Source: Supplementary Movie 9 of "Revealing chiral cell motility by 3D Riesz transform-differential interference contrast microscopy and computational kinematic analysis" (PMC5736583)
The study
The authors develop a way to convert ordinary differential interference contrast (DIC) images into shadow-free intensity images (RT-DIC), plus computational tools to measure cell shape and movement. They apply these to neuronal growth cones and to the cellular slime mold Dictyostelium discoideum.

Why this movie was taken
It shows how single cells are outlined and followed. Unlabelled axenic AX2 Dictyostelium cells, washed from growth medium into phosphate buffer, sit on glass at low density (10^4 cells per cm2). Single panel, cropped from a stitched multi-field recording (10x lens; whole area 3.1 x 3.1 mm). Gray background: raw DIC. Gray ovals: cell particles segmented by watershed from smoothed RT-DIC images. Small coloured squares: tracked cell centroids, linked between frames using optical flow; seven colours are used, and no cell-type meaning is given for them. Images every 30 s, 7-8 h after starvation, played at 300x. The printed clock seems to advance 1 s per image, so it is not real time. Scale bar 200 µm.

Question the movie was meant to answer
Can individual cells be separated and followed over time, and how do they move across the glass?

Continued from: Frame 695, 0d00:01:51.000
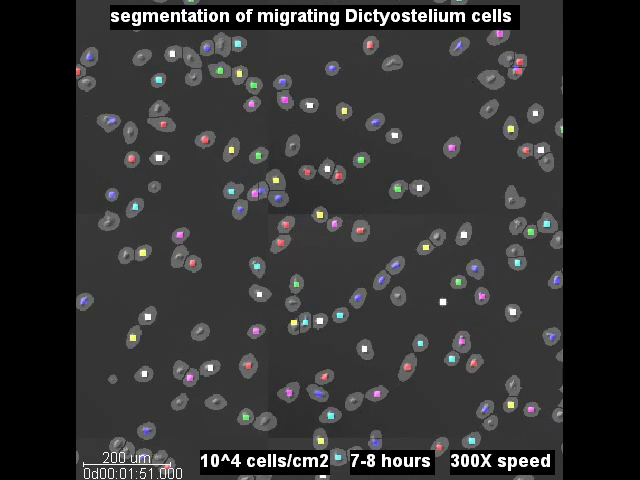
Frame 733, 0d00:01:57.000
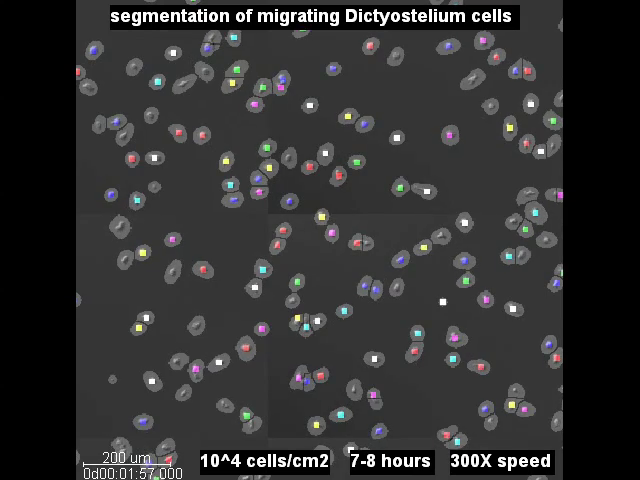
The amoebae have broken the long arc instead of extending it, so it was not a stable stream. Over about 3 min (if each clock second is one image), the two cells at its middle swung side by side, one dropping back about 25 µm while the other moved up, and a gap opened to the upper member. That weakens last note's cAMP-guided polarity reading, although the upper section became more compact.

Cells gathered elsewhere. Below the centre, two cells crawled about 35-40 µm (near 12-14 µm/min) to make a tight trio, and at the right, converging cells formed a compact group. Several pairs also closed up. Short-range attraction remains possible, but the central group shed an outer cell and a left-hand pair parted in opposite directions.

An isolated rounded outline right of the central group became elongated, then split into two, with a second cell body apparent and no visible newcomer. Division is plausible, but a hidden neighbour or over-segmentation is not excluded.

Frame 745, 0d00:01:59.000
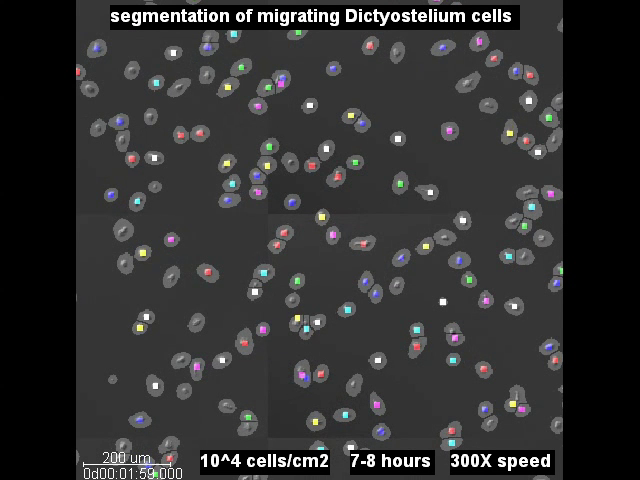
The amoebae are still repositioning individually. Only about 1 min has passed if each clock second is one image, so most moved a few micrometres and no stream appeared. In the upper left, a touching pair parted in opposite directions, each cell crawling about 13 µm, and a pair below the right end of the former arc also opened. Each cell probably kept its own leading pseudopod, with any adhesion too weak to hold them. At the right edge, another amoeba moved in beside the compact group. Short-range cAMP attraction is possible, but one arrival cannot separate it from chance.

The split outline right of the central group is again one, around an elongated cell body. That weakens last note's division reading and favours over-segmentation, though two touching cells are not excluded. The boundary in a lower-centre outline also vanished, so its marker's shift is not all migration. In the tight trio nearby, two markers now share an outline.

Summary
Starved Dictyostelium amoebae crawl one by one. From other work, actin polymerisation pushes out a pseudopod while myosin II retracts the rear, and starvation prepares cells to relay cAMP and stream together; AX2 cells on agar begin streaming near 7 h at far higher density (PMC6592521). Over clock 0:00-1:59 (120 images, about an hour), these cells stayed motile but never formed a mound or an advancing stream. Median net speed over 3 min held near 6 µm/min throughout, about a quarter of the measurements reached 9 µm/min and about 5% reached 12, with almost no shared heading and no visible pulses of faster movement. Contacts usually lasted a few minutes. The row of five broke by 0:15 and the right-hand file by 0:33. Contacts became somewhat commoner around 0:58-1:22, when the right-hand knot formed, loosened and exchanged members, then fell back; the long arc of 1:51 opened by 1:57. At 1:59 the cells were about as dispersed as at the start, although their number had risen by roughly a fifth, largely matched by more cells entering across the edges than leaving. The density, about 1.2 x 10^4 cells/cm2, is below levels at which cells under buffer aggregated in other work (below 2 x 10^4 was sub-aggregation, PMC6889452), so sparse neighbours probably explain the absence of streaming. In the authors' longer recording of this low-density culture, paths still show no aggregation centre near 12 h.

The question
Largely answered for movement, partly for tracking. Single cells can be separated and followed clearly while isolated. Contact is the weak point: touching cells shared outlines at 0:08, 0:33 and 1:59, markers swapped or jumped at 0:40, 0:52 and 1:51, lone cells were cut in two at 0:27, 1:29 and 1:46, and about a quarter of outlines carried no marker at any one time. Shared outlines reopened into two cells (0:15, 0:21, 1:10, 1:29), so they were not fusion, and no division was confirmed. Movement is persistent wandering: paths are nearly straight over 1-3 min and bend increasingly over 10-20 min, much like isolated cells elsewhere (5-7 µm/min, persistence about 9 min, PMC2358978). Moving cells showed no net approach toward their nearest neighbour at 25-120 µm; a steady bias of 1 µm/min would have been detected. Rare, brief or weaker cAMP attraction is not excluded.

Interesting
Motility is very uneven. About one in seven long-followed cells stayed below 1.5 µm/min for most of its track, including a marked cell in the upper centre that kept within about 10 µm for over 50 min, while neighbours left. A small object at the lower left did not move at all and may be debris or a dead cell. At least one apparently resting cell in the central group crawled off late, so slow does not always mean dead. A viability dye, LifeAct-GFP and higher magnification would tell.

Small groups persisted by exchanging members, most clearly the right-hand knot from 0:58 to 1:16. This could mean transient cAMP attraction or weak adhesion; confidence is low, because no overall approach bias was found and chance meetings also fit. Contact lifetimes could be compared with simulated persistent walkers, with adenylyl cyclase A or adhesion mutants, and with cells carrying a cAMP reporter.

Shape predicts movement. Isolated cells with elongated outlines (at least 1.5 times longer than wide) moved at a median of about 9 µm/min, almost exactly along their long axis, against about 5 µm/min for rounder ones; one elongated cell reached 20 µm/min at 1:22. A stable actin front, perhaps reflecting more advanced development, could explain this, since starved cells are known to be more elongated and faster than vegetative ones (PMC2581918). Confidence is high for the shape link, low for the cause; tracks carrying a developmental reporter would test it.

